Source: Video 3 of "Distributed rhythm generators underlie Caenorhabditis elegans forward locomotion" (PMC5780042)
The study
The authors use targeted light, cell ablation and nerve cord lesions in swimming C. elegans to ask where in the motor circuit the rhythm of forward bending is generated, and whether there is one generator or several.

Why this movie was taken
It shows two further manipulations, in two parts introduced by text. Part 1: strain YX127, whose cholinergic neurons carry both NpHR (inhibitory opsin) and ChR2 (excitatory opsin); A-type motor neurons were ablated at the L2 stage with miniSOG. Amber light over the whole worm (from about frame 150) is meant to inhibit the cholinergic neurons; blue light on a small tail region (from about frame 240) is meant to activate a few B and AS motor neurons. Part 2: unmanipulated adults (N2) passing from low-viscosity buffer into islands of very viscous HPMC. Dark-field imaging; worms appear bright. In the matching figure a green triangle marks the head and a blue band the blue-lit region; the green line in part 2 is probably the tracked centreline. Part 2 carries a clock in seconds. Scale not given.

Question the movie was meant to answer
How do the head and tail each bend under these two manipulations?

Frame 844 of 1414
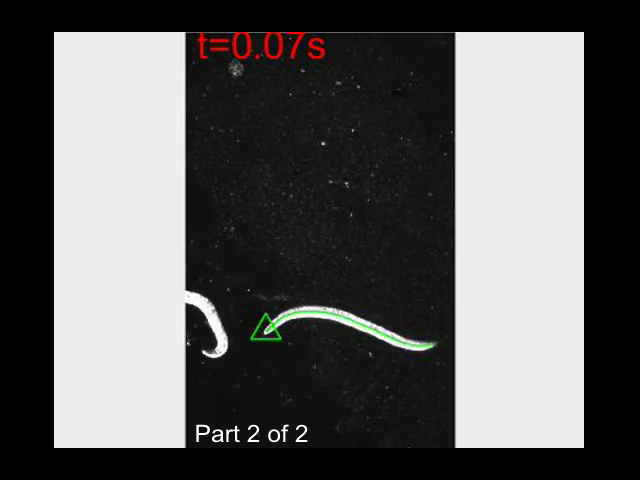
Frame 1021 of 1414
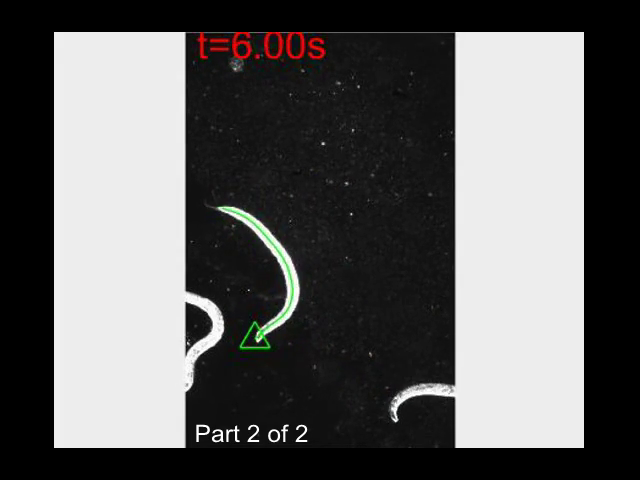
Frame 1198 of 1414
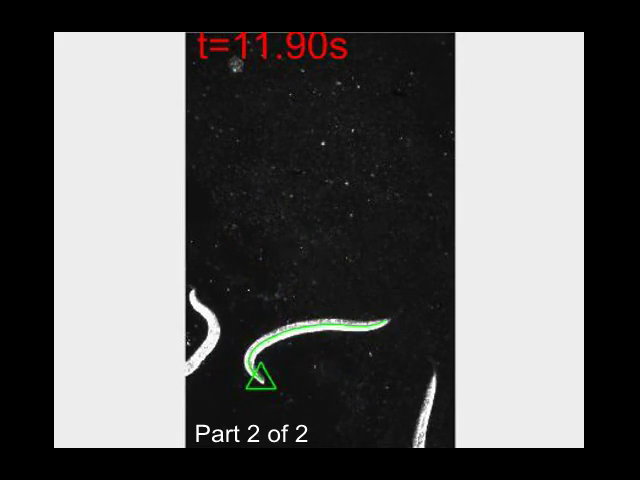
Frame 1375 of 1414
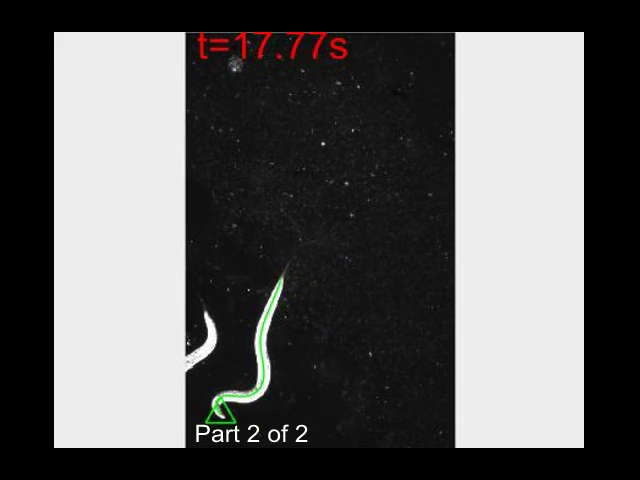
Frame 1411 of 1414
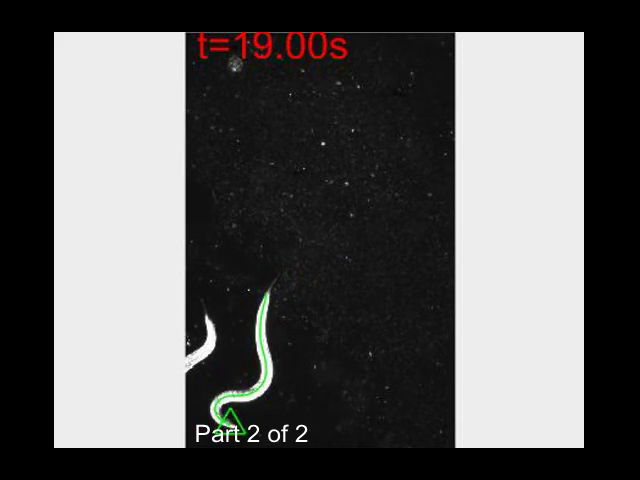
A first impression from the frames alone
Extra tail beats keep a constant interval while they shrink. Frames: same-side tail curls at 12.3, 13.5, 14.7 and 15.8 s are 1.1-1.2 s apart, close to the worm's first whole-body cycle of about 1.1 s, while the last one is weaker and the beats fade by about 16 s. Inference: period and amplitude separate. If rising drag alone were ending the beats, a proprioceptive oscillator might be expected to slow as well. A local timer losing drive, or a resonance ringing down, would keep its period. Only four curls in one animal.

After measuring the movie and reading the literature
Worm's tail keeps beating as gel swallows it
As one worm crawled head-first into thick gel, its tail still gave four beats about 1.15 seconds apart before stopping, but four beats and a roughly known gel edge cannot show what kind of clock drives them or why they stop.

What cannot be tested comes first: this is one worm, one entry and four beats, with no mutants, no paralysed controls and a gel edge drawn by the authors for a single moment.

A worm swimming head-first into very viscous HPMC slows at the head while its tail goes on beating. The reader saw the last tail curls come at equal intervals while weakening and proposed that period and amplitude are separable, as in a timer losing drive.

The beats are real. Same-side curls fall at 12.33, 13.52, 14.69 and 15.87 s near the tail and are visible by eye. They travel tailward and have no counterpart in the neck, so they are active and posterior.

The description is only partly right. Peaks near the tail tip are evenly spaced, but troughs of the same beats are not. No region shows lengthening (last/first interval 0.84-0.99), yet with plausible timing error a change of 15-20% could hide. The beats do not shrink steadily: the second is largest and only the fourth is clearly weak. The match to the first whole-body cycle is selective, as earlier cycles ranged widely.

The inference depends on where the gel is. Using the authors' line, most tail bending was in buffer in the first two beats (87 and 78%), so no oscillator would be expected to slow then. In beats 3 and 4 the share is 51 and 30%, and moving the line 15 pixels changes this to 70 and 52% or 32 and 19%. Those are the beats that matter, and for them the drag is unknown.

I think entry into the gel ends the beats (about 60%), since buffer length falls as they fade. Two results speak against it. The tail also paused at 9.8-11 s with about a third of the body in buffer, and the third beat was as brisk as the second although nominally half in gel. A change in drive remains possible (about 20%). Evenly rising drag is disfavoured, because it should give slower and larger bends. Passive ringing is excluded by overdamped physics, not by a test here.

In the two Video 2 worms tracked, period and amplitude are linked during two-frequency undulation: larger beats last longer (rho 0.93 and 0.85). Separation is therefore seen in neither; in the gel worm the correlation is undecided.

The source paper already plots these four beats, including the weak last one, in Figure 3-figure supplement 1B and reports the behaviour in 6 of 41 worms. What is left as new is the interval during fading, which one animal cannot establish.

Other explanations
(a) A local timer losing drive (about 20%): compatible, and the pause at 9.8-11 s shows that drive or coupling can change without the gel edge. In a toy threshold model, lowering drive alone lengthens the period (0.62 to 2.46 s) without shrinking the bend; lowering drive and threshold together shrinks it at constant period. Nothing seen separates this from the best explanation.
(b) Drag rising evenly on a proprioceptive oscillator (about 10%): published dependence is slower with LARGER bends (PMC8560089), and the model agrees. Not the pattern here, but the drag on this tail was not measured and was not uniform.
(c) Passive mechanical ringing (about 1%): motion at this scale is overdamped (established physics, not tested here).
(d) Waves passed on from the head (about 3%): neck has little at 0.85 Hz (0.09-0.11 at coordinates 29-35, against 1.54 at 77).
(e) Tracking artefact (about 1%): visible by eye and in the authors' own map.

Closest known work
PMC5780042 (source, opened): same worm and same four beats plotted and taken as evidence for a posterior rhythm generator. What is left over is the beat-to-beat interval against fading, which it does not analyse.
PMC8560089 (opened, passages): threshold oscillator with proprioception, slower and larger bending in more viscous uniform fluids, measured at the head; no gel edge in the passages read.
PMC12193037 (opened, passages): model tuned with oils of graded viscosity; no mixed environment in the passages read.
PMC5780044 and PMC4277086: abstract openings only, not opened.

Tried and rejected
Tests the claim needs but which cannot be run here: beat period against dye-marked gel contact in many entries; proprioception mutants; paralysed worms dragged across the edge. Run and against the claim: troughs are uneven; amplitude is not monotone; period and amplitude are linked in Video 2.
Run and against my own first reading: the 9.8-11 s pause with 33% of the body in buffer, and bending on the gel side in beats 3 and 4. I had called the tail mostly in buffer throughout; that is now limited to beats 1 and 2, and my verdict is lowered from 'not supported' to 'cannot tell'.
Rejected: Video 5 tracking (flips); first pass on Video 2 mixing lit and unlit periods (redone in 32); head-anchored centreline, spoiled by the triangle. Video 2 was sampled every 0.13 s, coarse for the 0.5 s beats of part 1, less so for part 4. In Video 2 part 1 the unlit periods gave rho -0.5 and -0.6 (n=5 each, not significant), so the link there is seen only in the 2FU window. In this worm rho ran from -0.60 to 0.70 across regions, none significant (n=5-6), so it neither shows nor excludes independence. Part 1 of this movie was not measured: no gel.

